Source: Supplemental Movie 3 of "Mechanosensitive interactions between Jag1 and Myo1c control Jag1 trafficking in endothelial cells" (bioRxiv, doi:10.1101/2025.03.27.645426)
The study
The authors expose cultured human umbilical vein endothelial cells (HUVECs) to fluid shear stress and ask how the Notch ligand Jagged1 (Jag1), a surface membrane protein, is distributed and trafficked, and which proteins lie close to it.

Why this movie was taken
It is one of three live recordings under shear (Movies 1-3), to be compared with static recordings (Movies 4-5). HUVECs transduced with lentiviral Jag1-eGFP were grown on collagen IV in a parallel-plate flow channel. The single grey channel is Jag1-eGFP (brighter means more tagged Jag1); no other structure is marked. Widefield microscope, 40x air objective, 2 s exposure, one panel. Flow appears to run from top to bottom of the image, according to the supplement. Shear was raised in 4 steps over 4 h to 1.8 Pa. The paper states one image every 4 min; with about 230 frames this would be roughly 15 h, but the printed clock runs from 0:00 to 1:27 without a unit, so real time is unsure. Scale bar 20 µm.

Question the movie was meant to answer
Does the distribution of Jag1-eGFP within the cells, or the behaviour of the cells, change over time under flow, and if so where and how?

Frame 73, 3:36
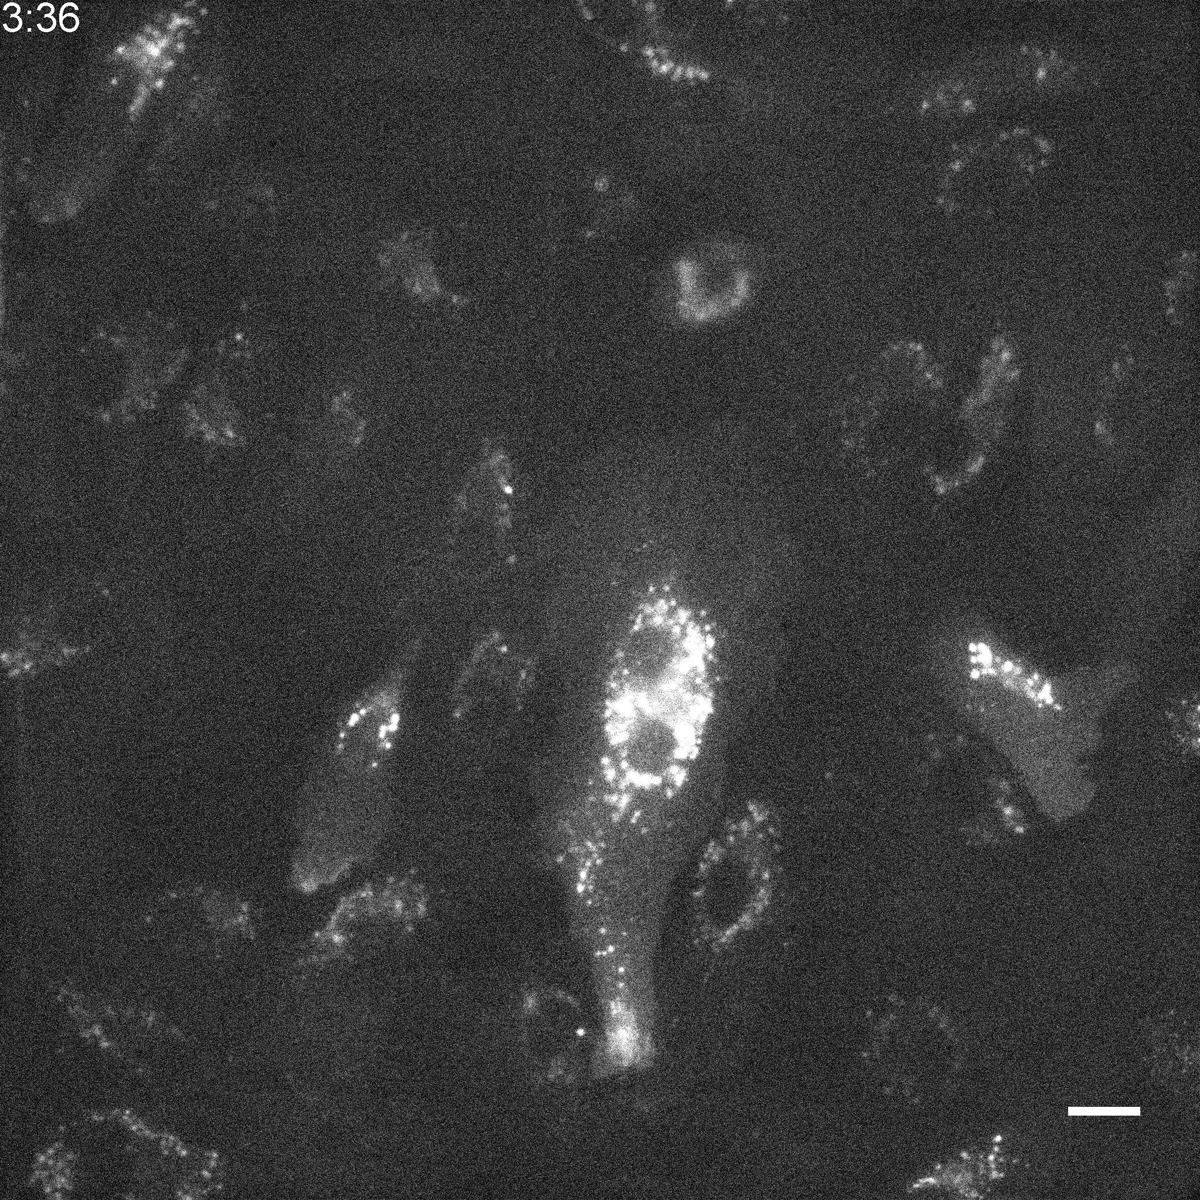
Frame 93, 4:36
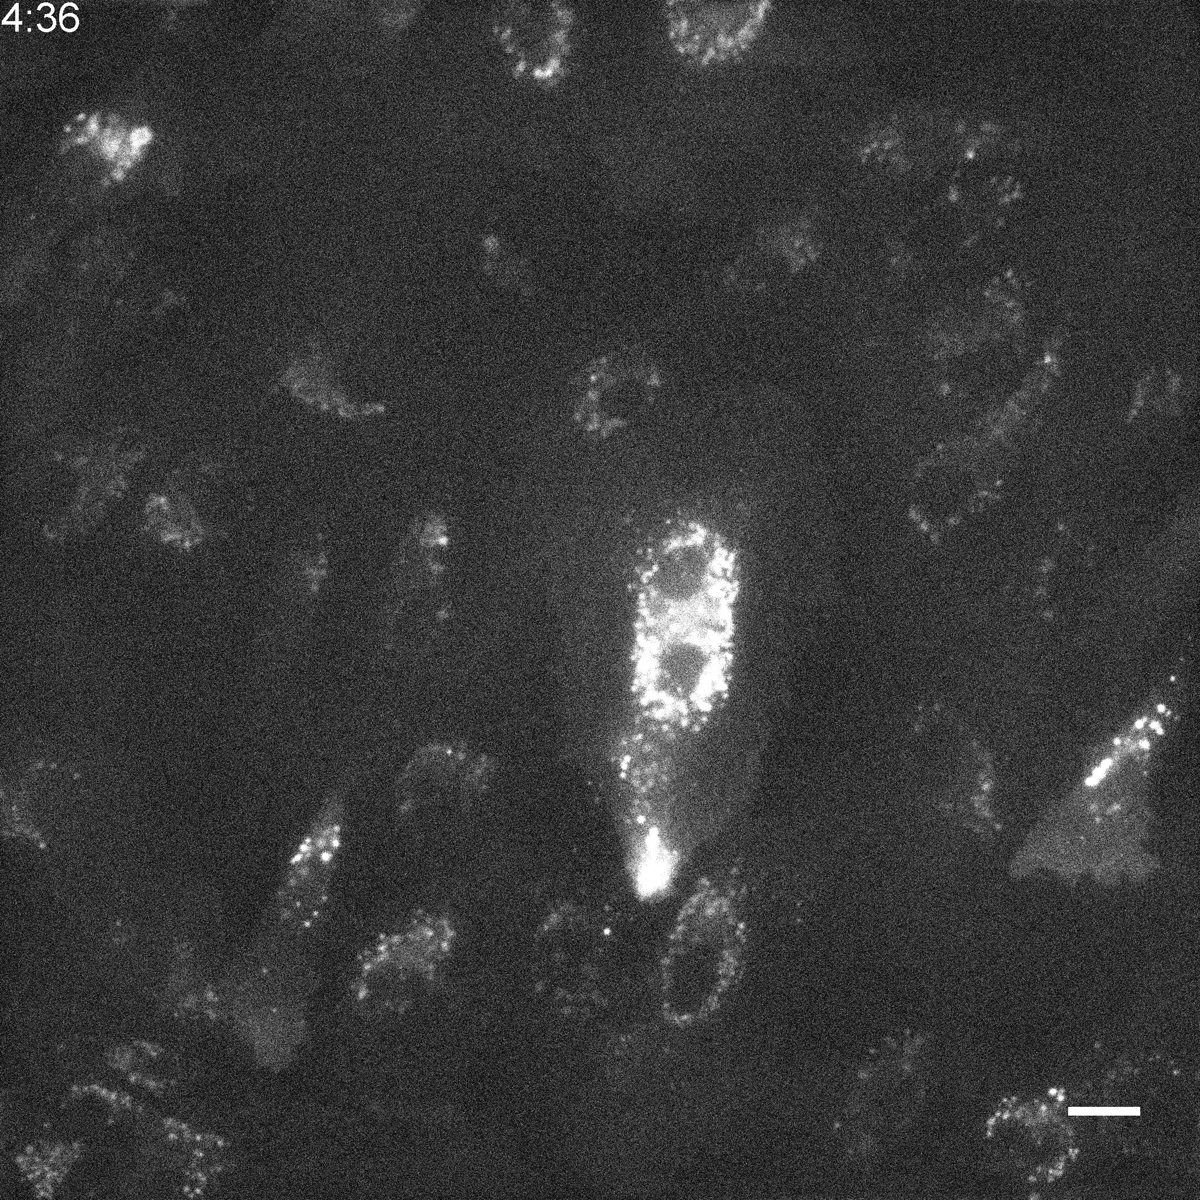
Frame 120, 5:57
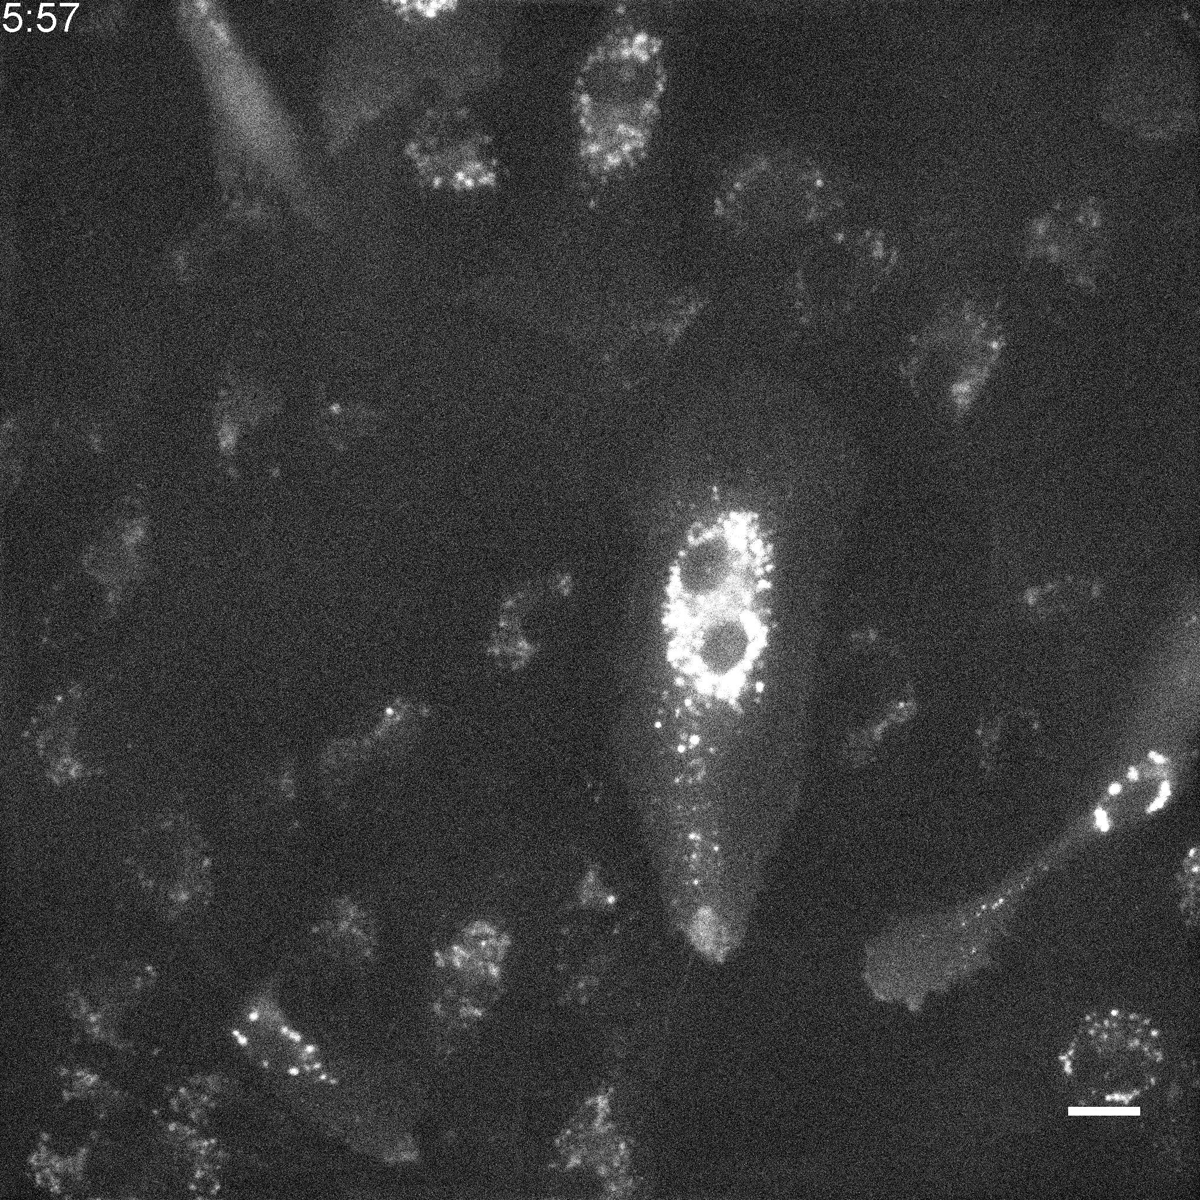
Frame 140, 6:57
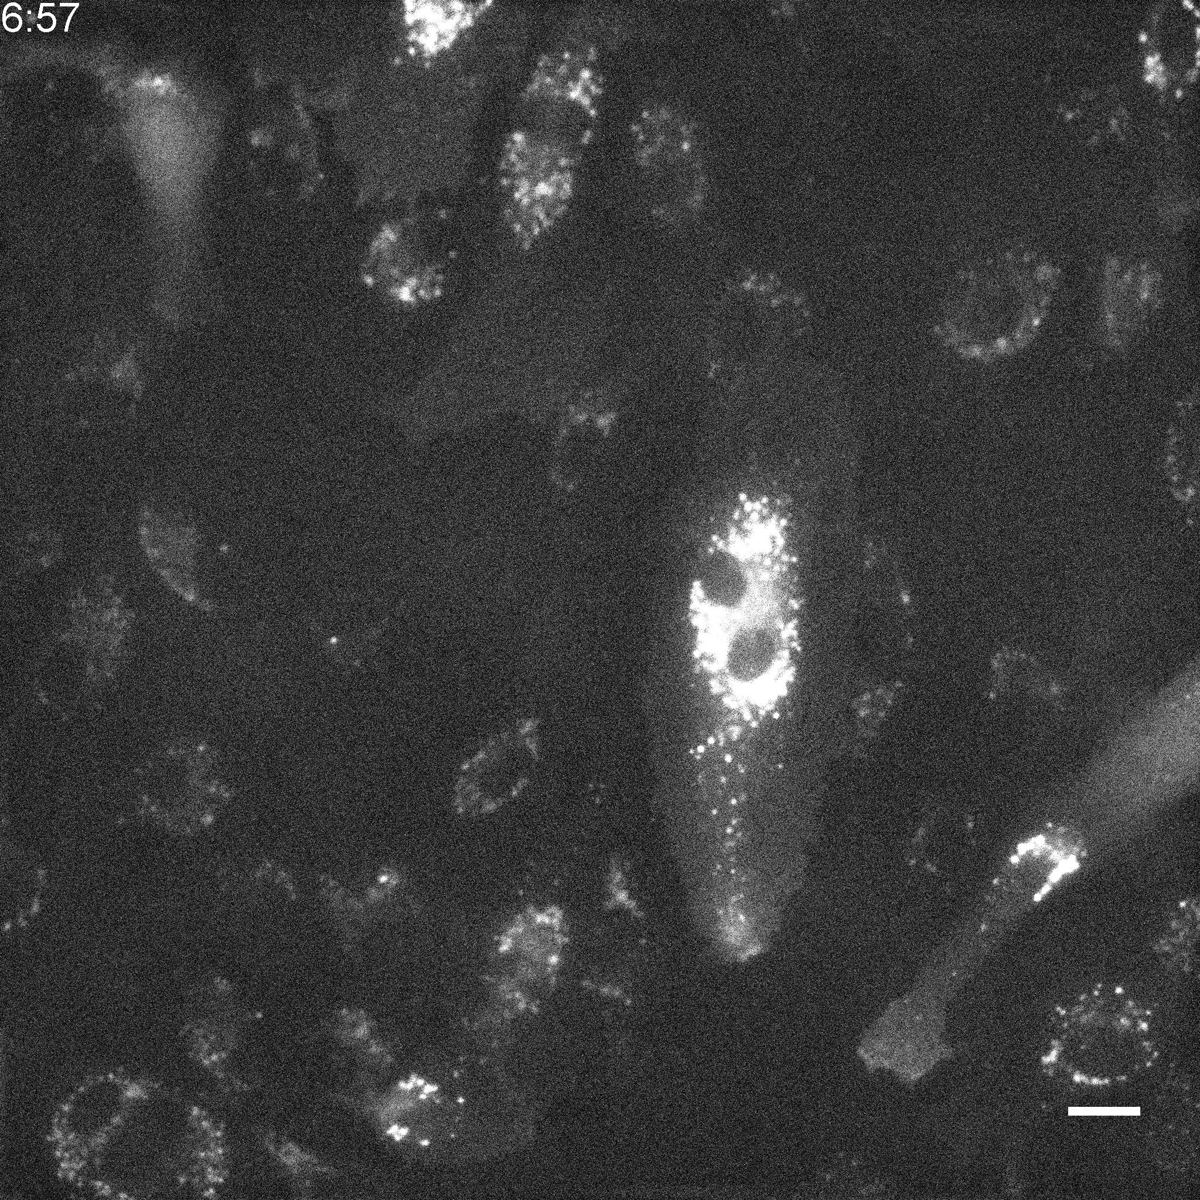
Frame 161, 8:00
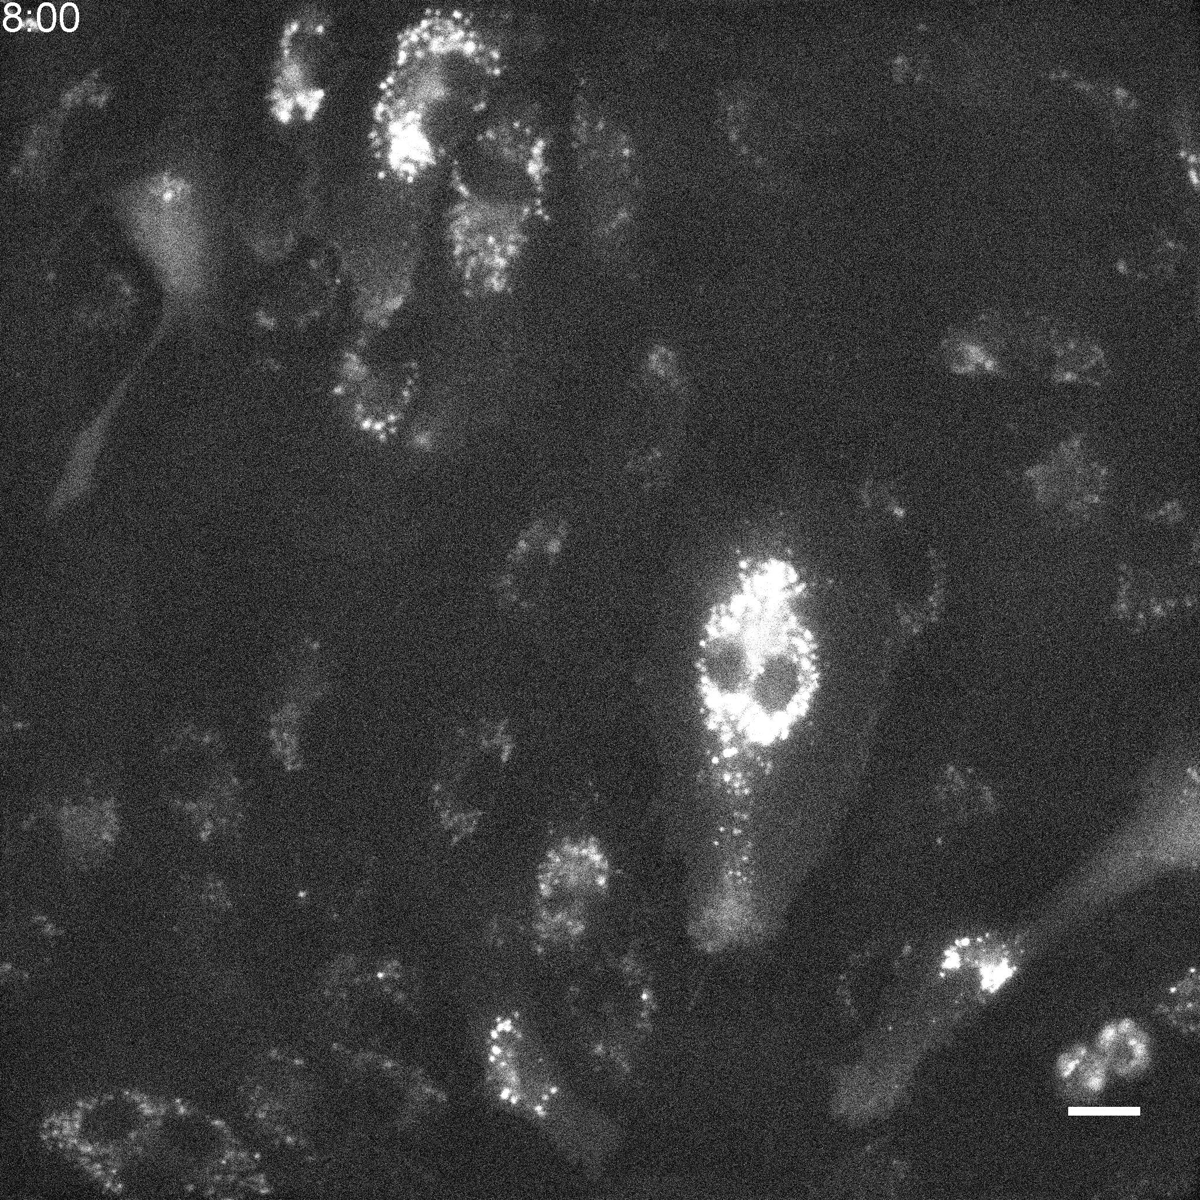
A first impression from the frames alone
Jag1 accumulates at the downstream end while the cell is not advancing downstream, and disperses when it migrates. Seen: the downstream end brightens while the front is still broad (frames 47-53). It stays brighter than the upstream sheet through tail retraction and a long stationary, elongated phase, then dims from about frame 162 as front and nuclei move downstream. During frames 73-93 this end behaves as a retracting tail, not a leading edge. Inference: the accumulation may mark an anchored or tail-like (uropod-like) pole, or surface ligand swept downstream on a stationary cell, rather than a migration front. Jag1 polarity would then be set by flow but cleared by migration. This differs from a simple 'Jag1 at the front' reading. It rests on one cell, and widefield cannot exclude local thickness.

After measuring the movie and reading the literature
Jagged1 downstream tips brighten even in moving cells
In one blood-vessel cell under flow, a tagged surface protein brightened about three-fold at the downstream end and faded when the cell crawled downstream, but that rule held in only 1 of 4 measured cells; brightness went with a narrow tip in 2 of 4, and cause is untested.

Flow makes several endothelial membrane proteins gather at the downstream end of the cell. The question was whether tagged Jagged1 gathers there only while the cell stays put, and disperses when it migrates. The decisive tests, a volume or membrane marker, surface-only label and blocked migration, cannot be run on these movies. What could be run, repeating the measurement in other cells, went against the rule: it holds in 1 of 4 measured shear cells.

In that one, the central binucleate cell, brightening is real. Mean tip signal rose from 25 to 75 while the upstream sheet stayed near 16-18, then fell to 30 and 25 as front and nuclei moved downstream. Background was steady and the tip essentially unsaturated. But at onset the tip was advancing at 5 px/frame, as fast as in the later migrating phase; it was the nuclei that moved upstream. The tip then retracted, re-advanced while bright, and became nearly stationary.

Part of the early rise goes with shape: tip area fell to a third, mean rose 2.8-fold, and box-summed signal was 0.92x. A fixed circle at the tip gave a 1.8-fold rise in sum, so material did become locally denser. The final fade is different: mean signal fell 40% and summed signal 29% with slightly larger area, just as downstream movement restarted. That is about one cycle of one cell.

Elsewhere the picture splits. In Movie 2 the tip is bright while front and nucleus advance, and dims as it widens from about 16 to 25 µm at steady nuclear speed (width -0.64, nuclear velocity -0.21). In Movie 1 the tip brightens while still 38 µm wide and correlates positively with nuclear velocity (+0.49) and only weakly with width (-0.28). A small cell in Movie 3 carries a bright rim while moving, with no relation to tip area. Narrowing therefore goes with brightness in 2 of 4 cells. Static protrusions showed no comparable enrichment, a weak control.

The best account, at about even odds, is a flow-polarised pole partly concentrated by narrowing or retraction, with some clearance in one cell. Cause and mechanism are untested.

The source paper already reports downstream accumulation, nucleograde transport, migration after polarisation, and static reorganisation on protrusion retraction. Downstream Jagged1 is known, as are Notch1, caveolin-1 and VE-PTP; caveolae gather as a cell rear retracts. What is left is a small descriptive addition, of modest interest.

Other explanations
1. Polarisation, then nucleograde transport, then downstream migration (source paper). For: Movies 1 and 3 polarise before sustained downstream movement; Movie 1 brightens before most narrowing; vesicles line up between tip and nuclei. Against: does not address tip retraction or the central cell's fade. About 30% as sole account; compatible with the best one.
2. Thickness or folding of a narrowing tip only. For: box sum 0.92x, area 0.33x; width relation in 2 of 4 cells. Against: later 1.5x gain, circle sum 1.8x, fade at near-constant area, Movie 1. About 15%; needs a volume marker, cannot be run here.
3. First reader's rule (set by flow, cleared by migration). For: 1 of 4 cells. Against: Movie 2 and the small moving cell keep bright tips; Movie 1's correlation is positive. About 5% as a general rule.
4. Passive sweeping by drag: untested, flow is never stopped or reversed.
5. Bleaching, focus or display: disfavoured by flat background and a stable upstream sheet to frame 93.

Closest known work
Nearest by molecule: PMC13440619 (opened passages): endogenous Jag1 polarises in the flow direction in HAoEC and HUVEC, about 1 Pa, 24 h; same pole, no dynamics against migration in the passages read.
Nearest by dynamics: PMC11509677 (opened passages): caveolae accumulate at the rear as it retracts, polarity lost and rebuilt at axis reversal; RPE1 cells, no flow, not Jag1.
PMC12877406 (opened passages): Notch1-GFP polarises downstream within minutes and is cis-endocytosed; tagged Jag1-mEmerald did not noticeably polarise in hdBECs, a contrast.
PMC11213468 (opened passages): caveolin-1 at the downstream end; static elongated cells have it at either end at random.
PMC10086590 (opened passages): VE-PTP moves to the downstream tip and is internalised; cites Mantilidewi 2014 (not opened).
Abstract only: PMC5696341 (NOTCH1 downstream), PMC6863396 (caveolae in rear retraction), PMC10774230 (VE-PTP).
Left as new: frame-by-frame tip brightness against tip width and velocity in a few cells, and one cell's fade at near-constant tip area.

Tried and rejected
First tip tracker jumped to a neighbour in frames 73-100; replaced by hand-placed tips and neighbour exclusion; frames 104-109 dropped from correlations. Upstream reference for frames about 125-160 rejected (other cells). Automated Movie 2 mask merged with neighbours and its printout was cut off; hand-placed tips used. Movie 2 frames 34-57 excluded (tip leaves the image); frame 64 unreliable (circle missed the tip). Tip/mid ratios in a check diluted by blurred mask edges, not used as enrichment. A check is noisy: tips are interpolated between hand points and several Movie 3 values (for example frames 75, 105) are low against a check. Another Movie 3 cell on the right was viewed but not measured. Bleaching and splicing rejected. 'Not advancing' rejected for onset. My earlier wording that brightness follows narrowing in general was cut back to 2 of 4 cells after a check.

